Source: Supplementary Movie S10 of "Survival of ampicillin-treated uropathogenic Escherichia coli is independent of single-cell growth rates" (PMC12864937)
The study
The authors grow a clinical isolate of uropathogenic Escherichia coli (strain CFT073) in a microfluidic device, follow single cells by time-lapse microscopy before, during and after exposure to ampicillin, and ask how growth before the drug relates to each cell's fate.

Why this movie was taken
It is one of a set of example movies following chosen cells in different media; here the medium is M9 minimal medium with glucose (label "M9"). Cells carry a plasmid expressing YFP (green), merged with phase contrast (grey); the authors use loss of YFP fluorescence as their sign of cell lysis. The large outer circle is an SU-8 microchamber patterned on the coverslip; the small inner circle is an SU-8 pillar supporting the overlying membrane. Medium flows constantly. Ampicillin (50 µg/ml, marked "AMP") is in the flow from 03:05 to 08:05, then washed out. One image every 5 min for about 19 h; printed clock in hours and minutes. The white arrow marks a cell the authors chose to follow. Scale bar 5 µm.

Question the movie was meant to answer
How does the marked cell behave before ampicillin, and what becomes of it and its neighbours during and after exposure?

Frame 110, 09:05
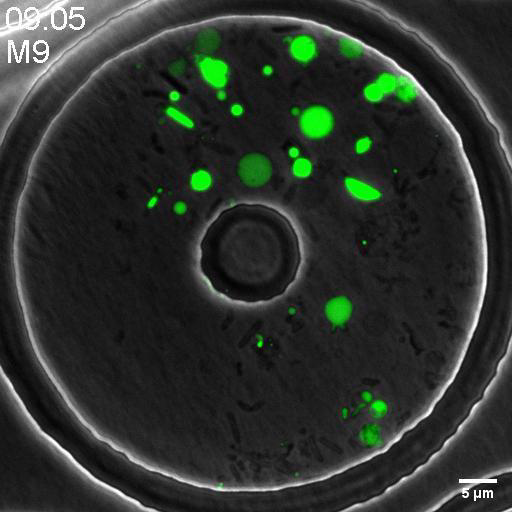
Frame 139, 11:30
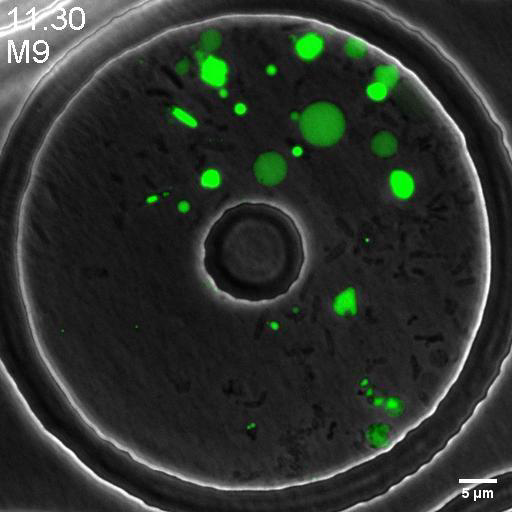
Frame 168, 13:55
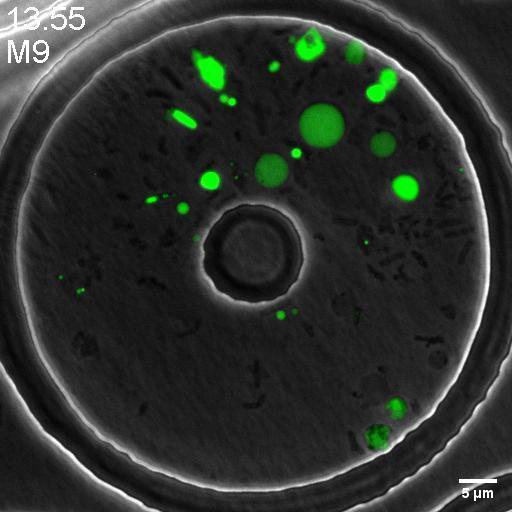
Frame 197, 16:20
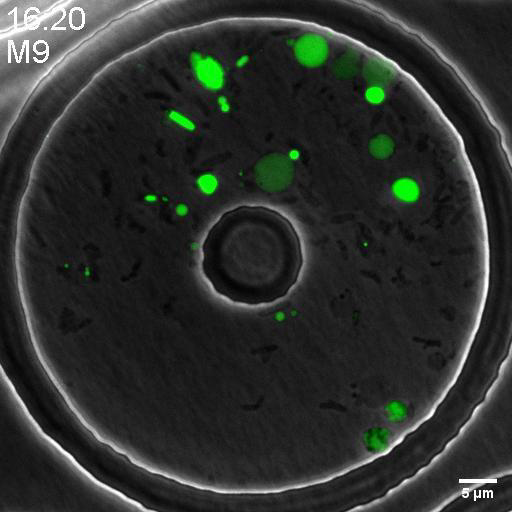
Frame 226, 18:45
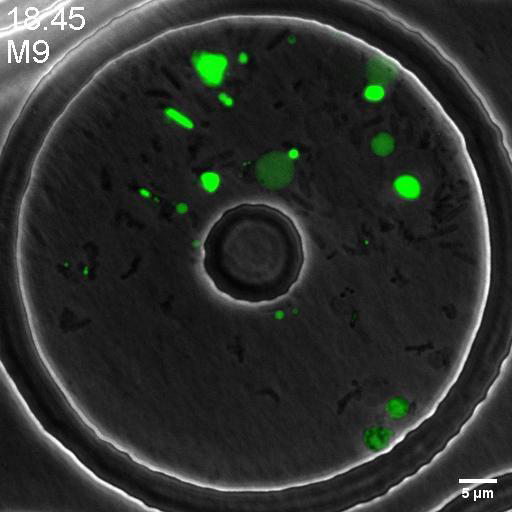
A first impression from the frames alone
YFP-free cavities or notches often precede conversion to a wider, dimmer disc, suggesting a two-membrane failure sequence. Seen: a small body has a bite at 09:45–10:15, becomes irregular, and is a pale disc by 11:30. The wall sphere hollows at about 12:20–14:05, refills and rounds by 14:20–14:35, then widens and dims by 15:35. Earlier conversions from bright body to dim disc occur within one 5 min interval, and some discs carry spikes or granular caps. Inference: the cavity may be an enlarged periplasm or infolded vacuole as the inner membrane retracts. Later inner-membrane rupture could let YFP fill the space still bounded by outer membrane, giving a uniform dim disc. On this reading dim discs are already dead cytoplasm held by the outer membrane, rather than swollen cells. Two or three examples do not establish the order.

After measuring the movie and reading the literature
Ampicillin-rounded bacteria form cavities and change size
After ampicillin, some wall-less E. coli bodies form dye-free cavities, but only 2 of 8 followed bodies clearly showed one before turning into a wide, dim disc, and one dim disc shrank and brightened again, so a fixed two-membrane death sequence is not supported.

Only 2 of 8 bodies that could be followed into a wide, dim disc had a clear cavity first; one had a faint dot, one an edge bite in the widening frame, four none. The tests that would settle membrane order, a membrane or periplasmic marker at seconds resolution and unsaturated intensities, cannot be run on this saturated single-reporter movie.

The two named examples are real. The small body beside the largest sphere is notched from about f114 to f136, dims at f137 and is a disc at f138. The wall sphere hollows, fills at f170-172, then widens until it is absent at f204.

Some measurements fit the first reader's idea that YFP escapes a broken inner membrane into the outer-membrane bag: the wall sphere's hull before filling equals its area afterwards (654 and 656 px), three bodies convert within a frame or two, and the small body loses about a third of its signal. Others do not. The wall sphere stayed bright on filling and dimmed only as its area rose from 608 to 1044 px, with the integral falling from 146 to 128. The small body's disc was 2.3 times its earlier hull. The body beyond the pillar became a dim disc first, showed cavities later at f129, then shrank from 1032 to 328 px and brightened from 72 to 234. Its integral halved and recovered, which pure dilution does not explain; display offset may, but this is untested.

In S12, one large mCherry body lost its vacuoles at f163-168 as it widened and was gone by f170. Yet its earlier vacuoles had gone by f136 without that end, and the lower body's cavities closed while it shrank. Closure is therefore not a reliable sign of lysis.

What is seen is cavities, widening, dimming, and one reversal. That discs are swollen or flattened cytoplasm with variable leakage is inferred, at about 55%; inner-membrane rupture remains possible for single abrupt cells.

The passages read of the source paper report L-form and amoeboid shapes and late lysis but not these events; Figs 1, 2, 4, 5 and 6 were not opened. Vacuoles in enlarged wall-less bacteria (PMC7264237), large periplasm and plasma membrane breaking before outer membrane are published. I score it as a new case of a known kind.

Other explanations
1. First reader's model: inner membrane retracts, breaks, YFP fills the outer-membrane bag. FOR: E's hull before filling (654 px, f169) equals its area after (656 px, f170); A, D, G abrupt; D loses signal; plasma membrane failing before outer membrane is reported in D. grandis and vast periplasm in E. coli spheroplasts. AGAINST: E stays bright after filling; D's disc is 2.3 times its hull; C re-concentrates; cavity clear in 2 of 8; YFP rim around E's cavity favours an internal vacuole. About 25% as a general account; possible in single abrupt cells. The needed tests (membrane or periplasmic marker, seconds resolution, FRAP) cannot be run here.
2. Flattening under the roof at constant volume: also conserves integral; not separable from swelling. About 10%; one neighbouring disc out of step argues against a common roof movement but not local flattening.
3. Focus, bleaching or display artefact: neighbours stay sharp and C re-brightens; under 5% for the events, though saturation and offset do affect the integrals.
4. Overlapping neighbours mimicking notches: possible for F, not for isolated C and D.

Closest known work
Nearest: PMC7264237 (opened in passages): vacuole number/size rises as wall-less bacteria enlarge; E. coli vacuole membranes carry plasma- but not outer-membrane proteins. Same: cavities of this kind. Differs: no vacuole loss with swelling, or disc re-concentration, in the passages read.
PMC7582836 (opened in passages): review; vacuoles in large spheroplasts; in D. grandis the plasma membrane breaks at low osmotic pressure while the outer membrane does not. Covers the mechanism claimed, in another species.
PMC7991099 (opened in passages): E. coli under narrow ceilings with beta-lactams becomes amoeboid or spherical with vast periplasm, and lyses when the outer membrane fails; hypertonic medium.
PMC8372035 (opened in passages): beta-lactam bulging, minutes of swelling, lysis in E. coli; no cavities or discs in passages read.
PMC12074638: not opened, seen only in search.
Left as new: at most, live examples in ampicillin-treated UPEC of a dim disc that re-concentrates (1 body) and of a cavity closing as a body widens (2 bodies).

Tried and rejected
Cavity as regular precursor: rejected, 2 of 8 clear. Cavity closure as herald of lysis: 2 of 4 cavity losses noted went with widening, so narrowed. Shared focus/pressure change: one disc compared, out of step; only one. Phase outline of an outer membrane across the notch: hinted in D, unusable from compression. Failed trackings: disc2 and bigdisc, disc31. Disc detector used only to find candidates. H and J too crowded to assign. S12 areas at f148-156 merge touching bodies, not used.

